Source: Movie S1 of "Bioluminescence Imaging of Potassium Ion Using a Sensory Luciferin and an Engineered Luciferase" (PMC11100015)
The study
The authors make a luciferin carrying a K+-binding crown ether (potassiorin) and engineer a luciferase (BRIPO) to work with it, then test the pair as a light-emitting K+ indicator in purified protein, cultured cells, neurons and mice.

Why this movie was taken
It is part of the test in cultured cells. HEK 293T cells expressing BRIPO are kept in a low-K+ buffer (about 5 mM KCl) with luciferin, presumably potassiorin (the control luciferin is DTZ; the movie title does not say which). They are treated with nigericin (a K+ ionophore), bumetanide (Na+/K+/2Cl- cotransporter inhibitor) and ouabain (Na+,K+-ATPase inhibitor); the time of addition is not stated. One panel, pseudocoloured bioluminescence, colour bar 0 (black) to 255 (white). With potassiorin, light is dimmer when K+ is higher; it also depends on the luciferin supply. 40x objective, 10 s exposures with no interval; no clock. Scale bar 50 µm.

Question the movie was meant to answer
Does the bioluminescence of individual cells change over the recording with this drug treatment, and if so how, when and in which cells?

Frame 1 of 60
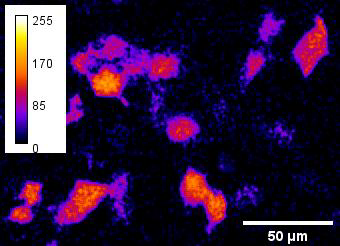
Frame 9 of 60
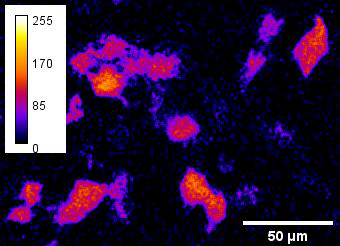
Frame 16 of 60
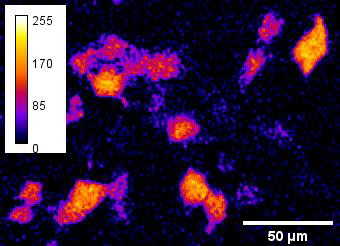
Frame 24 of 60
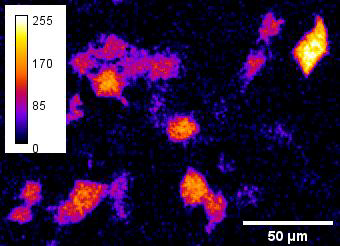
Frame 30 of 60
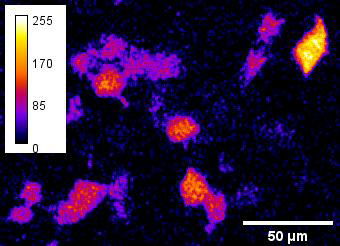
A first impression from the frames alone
Two touching cells start almost equally bright, then respond differently. Seen: the partners are close in brightness at the start. From frame 16 the upper brightens clearly and peaks near frames 19-21. The lower gains little, is below its pre-rise level by frame 24, and stays dimmer to the end. Established: such close neighbours meet nearly the same bath, drug and luciferin, and open gap junctions would tend to equalise their K+. Inference: the difference is probably intrinsic (rate of K+ loss, pH, luciferin uptake or export, or BRIPO stability), and the two cells do not share K+ strongly. A local supply gradient or a global display change explains this pair poorly.

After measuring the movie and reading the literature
Touching cells brighten unequally after potassium-releasing drugs
In one pair of touching cells that start equally bright, drugs meant to release potassium brighten one by about 40% and the other by about 15%, a difference within the ordinary spread of cells in the same movie and not proof that the two fail to share potassium.

What cannot be settled comes first: no raw counts, DTZ movie, reporter fluorescence, pH or coupling test is available, so the cause is untested. This is one pair in one recording.

The observation holds. After reversing the colour table, the two cells read 124 and 125 over frames 1-4. When light rises at frame 16 the upper gains 40% (38-43) and the lower 15% (13-17). Lower/upper goes from 1.00 to 0.92 just before the rise, 0.75 at the peak and about 0.70 afterwards, flat to the end. The cells do not move or saturate, and 27 ROI placements give the same result. Display offset changes the percentages but not the order. One correction: about 8% of the separation comes before the response.

The difference is not exceptional. Among 15 ROIs the upper ranks third and the lower eleventh, and 24 of 105 ROI pairs differ as much or more. Fig. 4c already plots a spread from about 1.15 to 1.65 in 39 cells, with DTZ cells near 1. Against this, the four other close ROI pairs in the movie agree better. In Movie S2, under another stimulus, 1 of 3 touching pairs responded unequally, and that difference faded.

A difference inside the cells is the likeliest cause (inferred). Lower starting K+ would give a smaller rise. So would less luciferin: the enzyme constants in Table S1 predict a smaller gain when luciferin is scarce. The lasting ratio argues against a difference only in how fast K+ leaves. Local supply was dismissed too quickly: response increases from left to right (rho 0.73), and the lower cell's far side rises less, although the pair runs against the left-right trend.

The claim that the cells do not share K+ strongly is untested. Wild-type HEK293 pairs are usually coupled, median 4.9 nS; on assumed volume and K+, I estimate equalisation in about 110 s, slower than the rise. Ordinary coupling is therefore compatible with unequal peaks, and late brightness is not calibrated to K+.

The paper shows the field and the spread, not the comparison of partners, in the passages read. Its 'before' panel shows the lower cell already dimmer and, by eye, matches frame 60 rather than frame 9. That could not be measured and is a question for the authors. All that is left as new is one pair's trace.

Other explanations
1. Position-dependent drug or luciferin delivery (about 20% as main cause). For: response rises with x across 15 ROIs, Spearman 0.73, p 0.002 (0.67 without the brightest; ROIs are not all independent cells). In the lower cell the near part rises 1.21 and the far part 1.10; upper parts 1.37 and 1.36. Against: the lower cell is further right yet responds less, and light spread may cause the within-cell gradient. Not excluded, contrary to the first reader.
2. Different luciferin decline as sole cause (about 10%). For: ratio already 0.92 before the rise; baseline slopes -1.05 vs -0.13% per frame. Against: monoexponential correction still leaves 1.51 vs 1.29; early drift against response across ROIs rho 0.44, p 0.10; later decay is alike within error, -2.5 +- 0.25 vs -2.9 +- 0.27% per frame in frames 22-36 and -1.0 vs -0.9 in 37-60.
3. Focus, overlap or display artefact (about 5%). Against: no drift, equal start, no saturation of the pair, robust to ROI and offset. A focus or thickness change in one cell cannot be excluded in a single channel.
4. Weak K+ sharing between the cells: cannot tell, not tested. Wild-type HEK293 pairs coupled in a median 100% of recordings, median 4.9 nS (PMC11346430). With an assumed 2 pL cell and 140 mM K+ carrying the current, I estimate equalisation in roughly 110 s, slower than the 50 s rise, so coupled cells could diverge. The flat late ratio would fit weak sharing only if light still reports K+ then, which is unknown.

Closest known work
Nearest: PMC11100015, the source (opened). Same field, drugs and per-cell spread in Fig. 4c. What is left as new: only the trace comparison of one touching pair, with equal start and lasting ratio.
PMC11346430 (opened, passages): wild-type HEK293 pairs have Cx43/Cx45 coupling; patch clamp, no K+ imaging.
PMC5681659 (opened, passages): GEPII single-cell K+ imaging with ionophores; ratiometric; no touching-pair comparison in passages read.
PMC6331434 (opened, passages): KIRIN/GINKO, K+ loss in HeLa with amphotericin B and ouabain; no partner comparison seen.
PMC12456824 (opened, passages): RGEPO in HEK293FT; notes that ion permeation is limited even with ionophores.
PMC5399176 (opened, passages): K+ dye and nigericin in macrophages; argues for single-cell analysis; different cells.
PMC7801950 (not opened, abstract only): ouabain promotes gap-junction communication in cancer lines.
Searches were limited to titles and abstracts of open papers.

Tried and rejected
Drift (none in sampled frames), saturation (none in the pair), repeated frames (none seen in frame differences), ROI placement and display offset (order unchanged). Starting brightness does not predict response (rho 0.0) and early drift does so only weakly (rho 0.44, p 0.10). Post-peak decay does not differ beyond error. Background climbs from about 1.7 to 3, so frames may have been rescaled; a common factor cancels in the ratio.
Rejected claim: that the pair is exceptional (24 of 105 ROI pairs differ as much).
Checks failed on code errors. A check used a Movie S2 baseline that included the jump frame; a check replaces it.

